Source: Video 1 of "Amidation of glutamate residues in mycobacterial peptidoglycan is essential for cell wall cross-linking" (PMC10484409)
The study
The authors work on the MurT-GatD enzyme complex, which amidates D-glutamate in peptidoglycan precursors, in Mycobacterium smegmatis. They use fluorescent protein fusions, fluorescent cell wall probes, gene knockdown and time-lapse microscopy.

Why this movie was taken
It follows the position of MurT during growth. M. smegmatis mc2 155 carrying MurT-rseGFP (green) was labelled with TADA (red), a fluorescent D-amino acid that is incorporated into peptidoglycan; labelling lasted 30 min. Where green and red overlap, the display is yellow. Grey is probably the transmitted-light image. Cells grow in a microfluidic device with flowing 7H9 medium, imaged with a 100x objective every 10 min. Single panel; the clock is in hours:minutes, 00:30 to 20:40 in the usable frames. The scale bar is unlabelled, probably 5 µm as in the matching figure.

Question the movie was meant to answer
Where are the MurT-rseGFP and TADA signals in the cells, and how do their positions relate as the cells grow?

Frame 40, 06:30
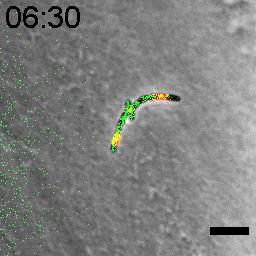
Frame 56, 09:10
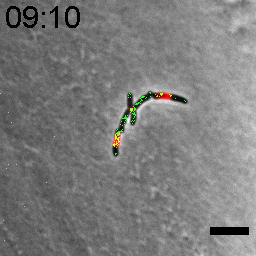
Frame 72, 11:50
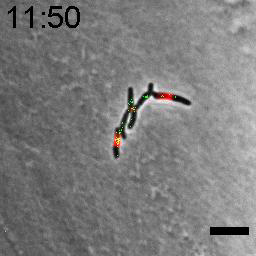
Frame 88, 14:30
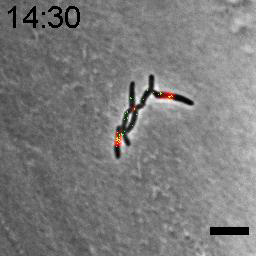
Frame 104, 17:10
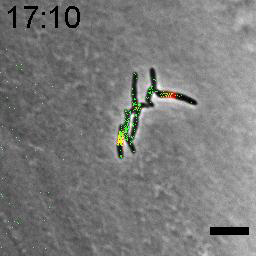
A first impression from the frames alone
MurT signal is persistently low in the outer caps for hours, although a freely diffusing protein should refill them. Seen: MurT signal falls from the TADA band to the cap in both outer cells. The clearer-side cap is nearly empty from about 06:30 to 18:00. After the 18:10 jump it is still speckled, while the TADA-poor inner part of the same cell is filled. The opposite cap is also sparse in dim frames although it lies nearer the high-background side, so the background gradient alone does not explain both. Established: a free cytoplasmic protein normally spreads across a bacterium in seconds. Inference: MurT may be held away from the caps by membrane domains, partner binding or a dense, poorly accessible polar cytoplasm. An unseen septum sealing the cap is also possible. TADA spill-over could sharpen the band edge, but it cannot brighten the TADA-poor inner part. This challenges the simple reading of a broad diffusible pool.

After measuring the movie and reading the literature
Green MurT signal stays low in grown ends
In all four outer cell ends we could measure in two movies, the green signal meant to mark the wall-building enzyme MurT was weaker than in the dye-marked band behind them in most periods, but the processed movies cannot show whether MurT itself is kept out.

Mycobacteria lengthen at their poles, so wall made after the TADA pulse lies between the red band and the tip. The tests that would identify the green signal there (raw profiles, free GFP, TADA without GFP, FRAP, a membrane dye) are not available, so the cause stays open.

What can be seen is a relative deficit. In 4 of 4 outer caps, two in each of two movies, green is lower than in the adjoining band in most measurable periods. In the main movie both caps are usually also below the inner part of the cell: in the right cell at frames 38-49, about 70-80% of inner pixels are lit against 5-9% of cap pixels. After the 18:10 jump the inner part stays at 97% or more while the cap falls from 76% to 38%, so the cap is low, not empty.

Several results go against a clean story. The left cap equals the inner part in one block, and its tip is often brighter than the mid-cap. In Video_2 the inner junction is sometimes as dark as the upper cap. A young inner pole is lower in some blocks and not in others. Green is clipped and rises and falls with the background, so its time course is not MurT behaviour.

Simple artefacts explain part only. The background gradient accounts for about a fifth of the difference at frames 30-42, but over half at 24-29. A Video_2 cap on the brighter side is still below its band. TADA spill-over does not account for the right cell's inner green, and phase width is similar.

In one cell the fall stays near the TADA edge while the cap grows from 7 to 21 pixels. A freely diffusing protein alone should not do this (established). My leading inference, about 40%, is that some green belongs to older cell material over a diffuse pool. Real MurT retention is next, about 30%: membrane-domain enzymes leave poles when M. smegmatis growth stops (PMC5784251), though growth slowing is not evident early here. A sealed cap is unlikely but not excluded.

The source figure and Fig. S1 show these same movies with dark caps, annotated as polar and mature-wall signal, while the still-image average peaks at poles. The passages read do not discuss the deficit. My searches of open papers found no report of MurT depletion in new caps.

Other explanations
(1) Real MurT retention in the cell body or sidewall, e.g. with the intracellular membrane domain (IMD), about 30%. For: IMD markers leave poles for sidewall in stationary phase, starvation and peptidoglycan inhibition (PMC5784251); it also fits low green at all ends including the Video_2 junction; dark cell area rises only 324 to 983 px (frames 18-104) and 310 to 559 px in Video_2, and Video_4 shows many cells by frame 104. Against: up to frame 60 the comparison movies grew only slightly more (2.3-2.5x vs 2.1x and 1.6x), so slowing is not shown early, yet the deficit is already present at frames 30-35; MurT was not shown here to be in the IMD.
(2) Gradient, clipping, focus or spill-over alone, about 20%. For: hard clipping; gradient explains over half at 24-29; band exceeds inner green in the left cell. Against: about a fifth at 30-42; the Video_2 upper cap is on the brighter side (x 112-116, band 119-123) and is still lower, 0.40-0.68 vs 0.91-1.00 (frames 42-48); equal width.
(3) Septum sealing the cap, about 5%. For: sharp step late in one cell. Against: no constriction or snapping seen at that edge. No membrane dye, so not excluded.
(4) Nucleoid or dense-cytoplasm exclusion, or other, about 5%. Untested.

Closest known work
Nearest opened: PMC5784251 (passages): IMD enzymes GlfT2 and Ppm1 leave poles for sidewall when M. smegmatis growth stops. Same: polar loss of envelope enzymes. Differs: other proteins and stresses, no wall-age mark. Left as new, if real: MurT itself, and a boundary near the wall-age mark (1 cell).
PMC10484409 (opened): same movie; dark caps visible, but text claims polar MurT.
PMC7864634 (opened, passages): MurG in the IMD, pole-enriched in growing cells, apart from assembly sites; not MurT, no long empty caps in the passages read.
PMC6191288 and PMC6644302 (search listings only): sidewall precursor synthesis; DivIVA and polar assembly.

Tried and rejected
Reading the 06:30-18:00 dimming or the 18:10 jump as MurT loss or recovery: rejected, background changes with it. Crowding as sole cause: deficit present at 30-35 in a simple chain. Pre-pulse profile: saturated, uninformative. First left-cell trace drifted and was replaced; left-cell trace after 110 and Video_2 frames 118-125 are invalid and not used. Video_3/4 late area segmentation failed (zeros). A general rule that green follows wall age was dropped: Video_2 junction and the young-pole blocks do not fit it consistently.

